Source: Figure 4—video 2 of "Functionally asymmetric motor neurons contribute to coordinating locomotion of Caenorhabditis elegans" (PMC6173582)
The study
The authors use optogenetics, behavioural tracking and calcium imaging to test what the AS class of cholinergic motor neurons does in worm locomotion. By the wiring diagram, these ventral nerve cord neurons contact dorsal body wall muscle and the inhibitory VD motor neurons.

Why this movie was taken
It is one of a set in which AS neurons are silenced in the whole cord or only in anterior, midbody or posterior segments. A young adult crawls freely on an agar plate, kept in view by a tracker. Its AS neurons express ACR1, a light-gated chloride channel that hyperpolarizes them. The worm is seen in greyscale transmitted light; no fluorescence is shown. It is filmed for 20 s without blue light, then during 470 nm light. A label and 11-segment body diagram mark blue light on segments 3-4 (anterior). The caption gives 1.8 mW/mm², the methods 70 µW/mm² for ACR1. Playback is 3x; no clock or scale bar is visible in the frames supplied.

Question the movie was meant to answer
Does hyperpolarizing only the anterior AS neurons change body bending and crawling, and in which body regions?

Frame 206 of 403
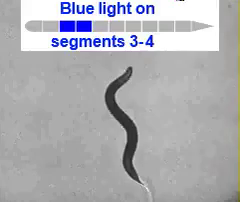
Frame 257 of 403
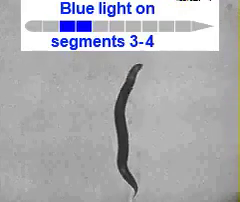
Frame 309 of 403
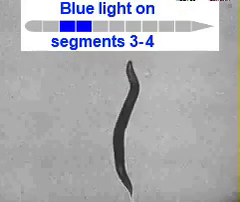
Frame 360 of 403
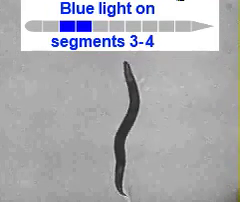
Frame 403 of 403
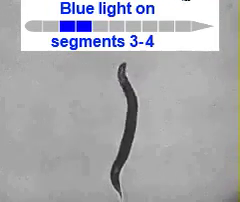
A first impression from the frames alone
A body bend lingers near the rear edge of the lit region instead of travelling to the tail. Seen: the bend that forms behind the neck at frame 345 has its apex at roughly one fifth of body length. By eye it reaches about 0.3 at 357-368 and about 0.4 at 391. By 403 it has broadened into one long curve without having reached the posterior body. That is nearly 6 s, assuming about ten frames per second, whereas baseline bends went from neck to posterior body in just over 2 s. By the label's diagram, segments 3-4 span about 0.18-0.36 of body length, so the bend lingers in the lit stretch and just behind it. Inference: silencing anterior AS cells may delay release of a bend to the next region, through weak dorsal drive or incomplete VD-mediated ventral relaxation, as well as reducing its depth. Weakening this: the first bend made after light onset (219-253) faded while still moving, so the hold is seen only once, and a spontaneous pause could look the same.

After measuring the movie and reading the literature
Silencing anterior AS cells slows the whole wave
In one worm, lighting AS motor neurons near the front weakened body bends and roughly halved wave speed from the lit stretch to the tail while the head kept swinging, so the 'lingering' bend is one of several slow bends rather than one clearly held at the edge of the light.

The tests that would settle cause could not be run: a shifted light stripe, several worms, or no-retinal worms under the same local light. What follows describes one anterior-lit worm.

A crawling worm passes bends from head to tail. The first reader saw a bend formed near frame 345, under light on anterior AS neurons, that seemed to stop near the rear edge of the lit stretch. I traced the midline in all 403 frames.

The bend is real and slow. Its peak moves from 0.14 of body length at frame 345 to 0.37 at 369 and 0.40 at 390, then flattens. But its front edge kept going, from 0.32 to 0.72 by frame 399. Nor is it clearly special. It took 42 frames to pass from 0.20 to 0.65; the three other crossings I could follow under light took 40, 44 and 52, against 20-26 before light. Without mean subtraction it is the slowest of the four (49 against 38-43). A short dwell at 372-390 is genuine.

The main change is in the whole wave behind the head. Speed was 0.59 of baseline in the lit stretch, 0.53 just behind, 0.46 in the middle and 0.40 in the posterior, with the head at 0.96. The same holds before frame 345. Shrinking baseline waves to the light-phase depth and adding noise does not reproduce it. Head swings continued and crawling nearly stopped.

Some measurements disagree. Raw peaks of one sign were not slowed between 0.2 and 0.6. Six crossings were lost, and a different baseline correction recovers two that ran near normal speed. In the other movies, slowing at and behind the light appeared in 2 of 2 worms (midbody, whole cord), but their heads slowed too, and the posterior-lit worm slowed mildly everywhere. That worm also froze in lit and unlit body late on, so a pause may add to the effect here.

I put 75% on a slow, weak wave from the lit stretch backward as the description of this worm. That AS silencing causes slowing rests on the paper's whole-cord controls. Weak dorsal drive, VD relaxation and mechanical stall are untested.

The paper already reports hindered propagation behind anterior and midbody AS inhibition in about half of animals, plots such a kymograph with a broad late bend behind the lit box, and shows bending lowest just behind the lit segments. Fouad et al. describe related head-tail uncoupling without studying AS cells. Only a one-worm speed profile is added.

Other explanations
1) Hold specific to the rear edge of the light (the reader's reading). For: peak dwells at 0.36-0.43 during 366-390; local speed 0.18 in 372-390; slowest of 4 without mean subtraction. Against: front edge keeps advancing; not slowest after mean subtraction; posterior equally slow over the whole period; not seen in the other movies. The needed test, moving the stripe one segment in many worms, cannot be run. About 0.10.

2) Spontaneous pause near the end. For: the posterior-lit worm froze along 0.2-0.94, in lit and unlit body, at 345-385. Against: slowing is the same size in frames 230-344. About 0.2 as an added contribution, 0.05 alone.

3) Response to blue light as such. Against: ATR-minus animals keep or nearly keep their speed, but those data are for whole-cord light and crawling speed, not wave speed. About 0.05.

4) Measurement artefact. Against: bias test above. The exact peak position after 393 is unreliable because the lobe is flat. About 0.02 for the slowing.

5) One-sided delay. For: raw peaks of one sign took 13-14 frames from 0.2 to 0.36 against 3-6 before; the other sign was not slowed there. Against: zero-crossings of both signs were slow. Sides could not be named. About 0.10; not excluded.

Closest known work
Nearest: PMC6173582 (source, opened), the same experiment, reporting hindered propagation behind anterior or midbody AS silencing and plotting kymographs and movement per segment. Left as new: only a wave-speed profile from one worm per condition.

PMC5780042 (Fouad et al. 2018, passages opened): silencing neck muscle, cholinergic neurons or B neurons uncouples head from tail and reduces neck amplitude, often with a faster tail; for anterior cholinergic inhibition some worms slow instead. AS neurons were not investigated in its cell-removal tests. Same: regional silencing and head-body mismatch. Different: here the body slows and no faster tail rhythm appears.

PMC7986531 (passages opened): GABA-transmission mutants crawl more slowly. Relevant to VD, but neither local nor AS-specific.

PMC5780044 and PMC8560089: abstracts only.

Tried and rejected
A speed minimum confined to the rear edge of the light: not in the whole-period profile, though a brief one exists at 372-390. Shallow-bend bias as the cause of slowing: rejected by simulation. One-sided delay: suggested by raw peaks, not by zero-crossings; left open rather than rejected. Late freeze in the posterior-lit worm as local holding: rejected, it spans lit and unlit body. Background registration is used only as support because of possible zero bias. Dorsal and ventral sides could not be assigned. Not runnable here: shifted stripe, more worms, no-retinal worms with the same local light.

